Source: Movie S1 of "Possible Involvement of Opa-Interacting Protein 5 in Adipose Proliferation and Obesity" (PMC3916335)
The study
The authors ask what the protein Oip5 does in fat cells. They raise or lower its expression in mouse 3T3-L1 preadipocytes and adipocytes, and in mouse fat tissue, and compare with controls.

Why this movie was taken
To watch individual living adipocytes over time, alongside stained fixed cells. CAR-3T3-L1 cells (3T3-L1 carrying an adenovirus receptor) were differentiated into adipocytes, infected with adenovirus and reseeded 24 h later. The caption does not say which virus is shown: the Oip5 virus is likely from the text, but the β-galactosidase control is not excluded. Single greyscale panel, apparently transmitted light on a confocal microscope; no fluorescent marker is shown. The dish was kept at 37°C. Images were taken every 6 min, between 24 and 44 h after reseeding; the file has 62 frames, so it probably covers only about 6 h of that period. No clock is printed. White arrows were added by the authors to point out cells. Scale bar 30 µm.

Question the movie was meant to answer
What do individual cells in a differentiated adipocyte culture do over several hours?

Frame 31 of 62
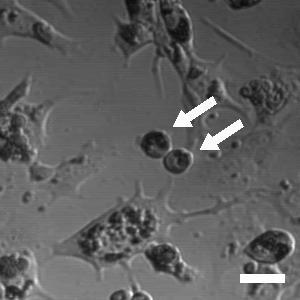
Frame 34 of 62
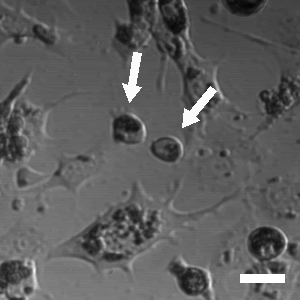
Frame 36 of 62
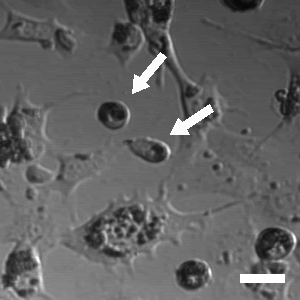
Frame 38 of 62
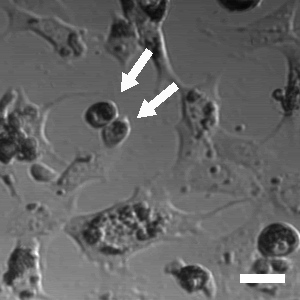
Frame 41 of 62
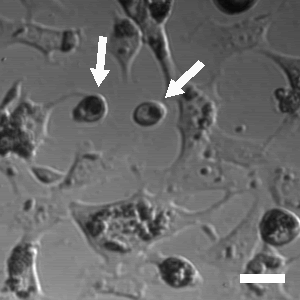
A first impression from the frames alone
Sister cells appear to inherit unequal inclusion loads. After cleavage one daughter is usually filled with dark inclusions while the other has a pale body with one compact clump, clearest in frames 27, 34-38 and 53-56. The difference survives several rotations, although it is weaker around frames 43-50. If real, one division could create sister fat cells with different lipid stores. In frame 62 the loaded daughter shows a pale area, so orientation matters, and identity through frames 52-55 partly relies on the load itself.

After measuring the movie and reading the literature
One dividing fat cell leaves unequal sisters
In the one measurable division, one daughter was slightly larger and usually showed about twice as much dark, droplet-like material as its sister over about three hours, but the material was not shown to be fat and a chance split of a lopsided clump could explain it.

The tests that would decide this, a neutral-lipid stain, three dimensions and many divisions, cannot be run on this movie. What follows rests on one division.

A cell carrying dark, droplet-like inclusions rounds up near frame 21 and cleaves at frame 25. Its daughters were outlined in 24 frames from 26 to 56, about three hours. One always has more dark area, median 328 against 150 pixels, a ratio of 2.15. In the 13 frames where both are similarly round the ratio is 2.11, so elongation of the pale sister is not the whole reason.

Several measurements weaken the reading. The loaded daughter is larger, 1.22-fold in area and perhaps 1.36-fold in volume. Correcting for volume leaves dark area higher in 22 of 24 frames, ratio 1.59, but integrated darkness in only 18 of 24, ratio 1.11. In frames 43 and 46 the difference is no more than size. The two daughters' dark area sums to more than the mother's, so the measure is not a calibrated load. And frame 25 lacks the final pattern: the upper lobe is pale and the clump lies across or below the furrow, yet the upper daughter is dark one frame later. The pair turned or material moved; six minutes is too coarse to say.

Identity through the contact at 52-53 was judged by size alone: 124 pixels of change without a swap, 386 with one.

Chance is adequate but not proven. Cutting the round mother's dark material into equal halves reached the observed 68% share at 1-31% of angles, depending on frame; a part holding 55% of the area reached it at 19-33%. Twenty independent units would do so 20% of the time, forty 7%. I infer passive splitting of a few clumps at a mildly unequal cleavage. Regulated segregation is not excluded, merely unneeded.

It was not shown to repeat. Movie S2's marked event has no rounded stage and one product joins a crowded cluster; another division in this movie is cropped.

The source paper reports the division; the text and figures examined do not mention unequal contents. PMC5407891, opened in passages, filmed dividing droplet-bearing 3T3-L1 cells without a split measurement in the text read. Unequal, size-linked partition is known in colon cells (PMC12829991). What remains is one real, unremarked example of a known kind. That the dark material is lipid, and that it was inherited unequally by any mechanism, are untested.

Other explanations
1. Optics, thickness and size account for most of it (about 25%). For: volume-normalised integrated darkness ratio only 1.11, 18/24; frames 43 and 46 no more than size; metric not conserved across division. Against: ratio 2.11 in 13 shape-matched frames, and a rounded sparse-inclusion cell nearby is pale.
2. Regulated asymmetric droplet segregation (about 5%). For: the difference lasts. Against: one division, no polarity marker, clump at the furrow in frame 25, chance adequate.
3. Identity swap at 52-55 or 38-39 (about 5%). Against: size matching favours no swap, and the difference is established in 26-37 before either contact. A swap at 52-55 would affect only the late frames.
4. Dark bodies are not lipid (vacuoles, lysosomes, infection-related granules; about 5%). Cannot be tested here; the culture is Oil red O-positive in bulk, but these cells were not stained.

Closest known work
PMC5407891 (opened by passages; its movies not viewed), nearest: phase-contrast movie of differentiated 3T3-L1 cells with droplets dividing into two daughters. Same cell line and event; the passages read do not measure the split. Left as new: one measured pair with unequal dark contents.
PMC12829991 (opened by passages): unequal cytoplasmic partition in colon cells, linked to daughter size, with a binomial model. Same principle; different cells, no droplets.
PMC12706016 and PMC12322191 (search openings only, not opened): unequal mitochondrial segregation, different organelle and systems.
Ten searches gave no measured droplet split between sister adipocytes; an eleventh was refused. Titles and abstracts only, so absence is weak evidence.

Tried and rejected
Gradient-watershed masks leaked around B and at contacts, so their areas were discarded. B's darkness against eccentricity or area: no significant link (rho -0.28 and 0.29, p 0.19 and 0.17). An early half-plane test on a fixed disc with darkness weights gave 0.51-0.83 at six angles; it used a different measure and was replaced by the matched test, which is less favourable to chance. Movie S2 and the edge division were rejected as repeats. Frames 25, 33, 38, 39, 44, 45, 47, 48 were left out of the contour series; all but 25 are in the cruder series.

